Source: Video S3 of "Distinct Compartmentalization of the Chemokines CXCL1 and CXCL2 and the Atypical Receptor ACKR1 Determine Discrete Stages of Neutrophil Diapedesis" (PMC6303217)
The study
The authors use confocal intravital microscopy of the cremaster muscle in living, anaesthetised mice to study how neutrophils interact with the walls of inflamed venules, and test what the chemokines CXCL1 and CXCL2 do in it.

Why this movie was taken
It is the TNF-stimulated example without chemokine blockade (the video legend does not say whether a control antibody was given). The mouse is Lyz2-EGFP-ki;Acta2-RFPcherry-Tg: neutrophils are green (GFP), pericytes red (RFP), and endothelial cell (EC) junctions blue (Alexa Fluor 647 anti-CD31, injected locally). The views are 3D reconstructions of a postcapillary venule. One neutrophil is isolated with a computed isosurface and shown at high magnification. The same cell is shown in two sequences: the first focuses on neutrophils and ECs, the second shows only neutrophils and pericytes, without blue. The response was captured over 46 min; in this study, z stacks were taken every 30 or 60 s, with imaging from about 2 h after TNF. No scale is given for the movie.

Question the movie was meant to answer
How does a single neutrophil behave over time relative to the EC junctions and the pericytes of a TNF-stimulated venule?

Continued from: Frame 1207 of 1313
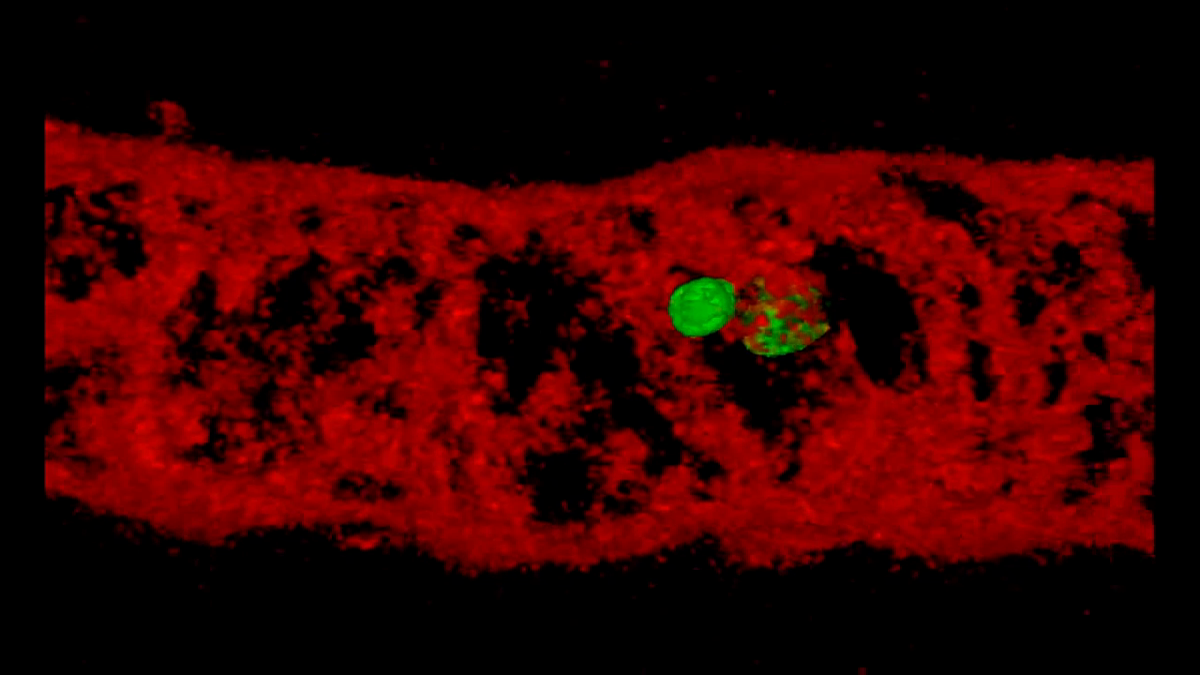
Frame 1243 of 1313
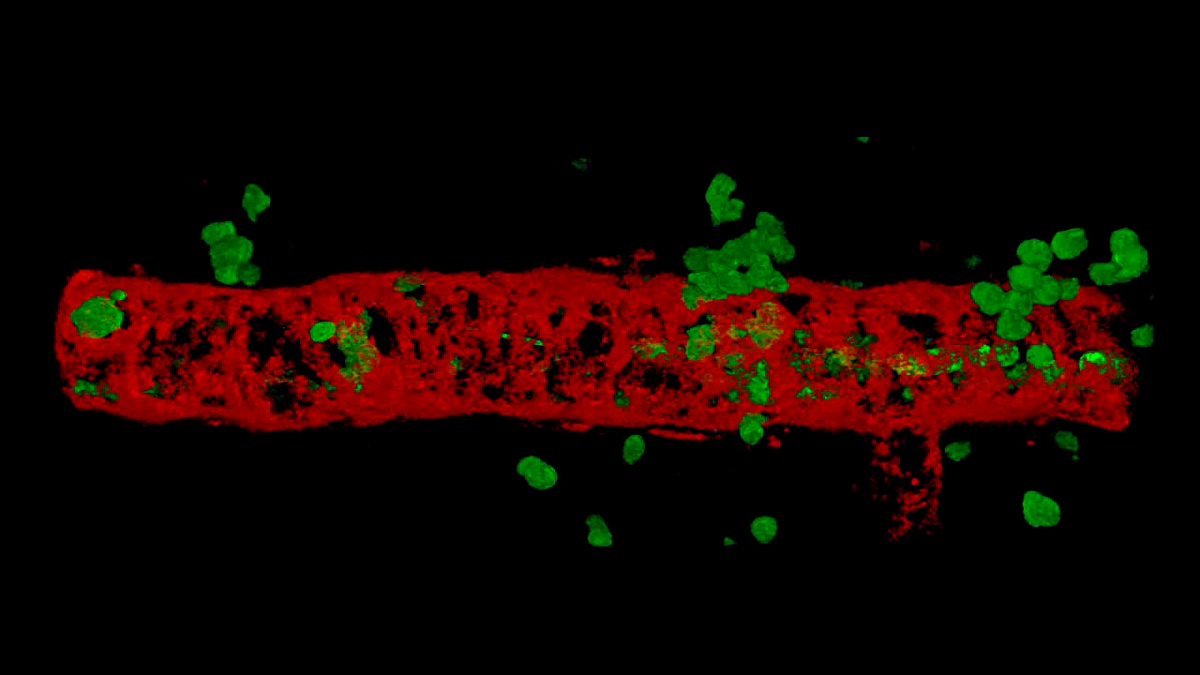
Many more neutrophils are outside the venule than at frame 73: their GFP area beyond the sheath is about three times larger in the same outside view. Recruitment through both layers has therefore continued while one cell was being followed, though no other crossing is shown. The tracked neutrophil itself does not advance here. It keeps its exposed lobe and its pericyte-veiled partner while the view draws back and the other neutrophils are restored, so exit is still incomplete at this last time point.

The restored cells help to test the breach. Neutrophils clear of the sheath have smooth, unbroken GFP outlines, whereas many overlying the vessel are broken up by Acta2-RFP, as expected of cells inside it or within its wall. The tracked cell shows both appearances, which fits straddling the pericyte layer with its smooth lobe outside. Next to its veiled part, more speckled GFP now appears, so at least one other neutrophil probably lies beneath the sheath there. Whether it will use the same exit is unknown.

Extravascular neutrophils form groups along one margin, where smaller groups stood at frame 73, with scattered cells across the vessel. In other work several neutrophils leave through one gap (PMC6530229); reuse of exits or attraction between neutrophils in the tissue would both fit.

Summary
TNF-inflamed venules let neutrophils out through two cellular layers, endothelium and then pericytes, with basement membrane (unlabelled here) between. No clock is shown, but the tracked cell changes in 46 steps over the stated 46 min, so each step is probably one minute. Frames 73–259 show many neutrophils in or on the vessel and few in tissue, at one time point. The tracked neutrophil then crosses the endothelium beside a CD31 junction in about 6 min (349–415, labelled TEM): a part beneath the junction grows as the exposed part shrinks. It crawls between the layers for about 40 min (490–664), advancing, reversing and changing lobes, while the junctions keep their outlines. In the last three steps a small lobe appears and the body shrinks. The second sequence (949–1153) replays the crawl against pericytes: the cell skirts a large sheath opening and ends with its lobe over a smaller one. Turned views (1177–1243) probably show that lobe outside the sheath and the rest veiled by Acta2-RFP, so exit is incomplete. GFP area outside the vessel is about threefold larger at 1243 than at 73. Integrins, contractile actin and retained chemokine probably drive these steps, but none was imaged.

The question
The movie largely answers this. The neutrophil crosses the endothelium beside a junction, crawls back and forth beneath it, then probably begins to breach the sheath at a small existing opening. Crawling and reversal are clear. Position between the layers is well supported: from the tissue side pericyte signal covers the cell, and from the lumen CD31 does. Exact depth during crossing is less certain, because CD31 does not mark whole endothelial bodies and overlap in projection is indirect. Complete exit is not shown. I followed one cell in one vessel, without a blocked comparison here, so the movie cannot assign steps to CXCL1 or CXCL2.

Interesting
1. Neutrophils outside the vessel gather in a few groups along one margin, and these are larger at 1243 than at 73. Exits may be reused, as in other work (PMC6530229), or neutrophils may attract one another. The growth is clear, the cause unknown. Test: track every exit site, with and without blocking LTB4 receptors.

2. The tracked neutrophil bypasses a large gap in Acta2-RFP and probably leaves through a smaller one that was already there when crawling began. Exit may depend on local chemokine, ICAM-1 or thin basement membrane more than gap size; a dark area may also contain pericyte with little RFP. Moderate confidence, one cell. Test: add a pericyte membrane label, with collagen IV or laminin and CXCL1 staining, and map many exits.

3. The neutrophil moves most of its visible body across the junction within about two steps, yet CD31 shows no lasting hole. This could mean rapid resealing or a pore below resolution. Fairly sure of no large hole; low confidence about the mechanism. Test: faster imaging with VE-cadherin and a perfused dextran to detect leakage.

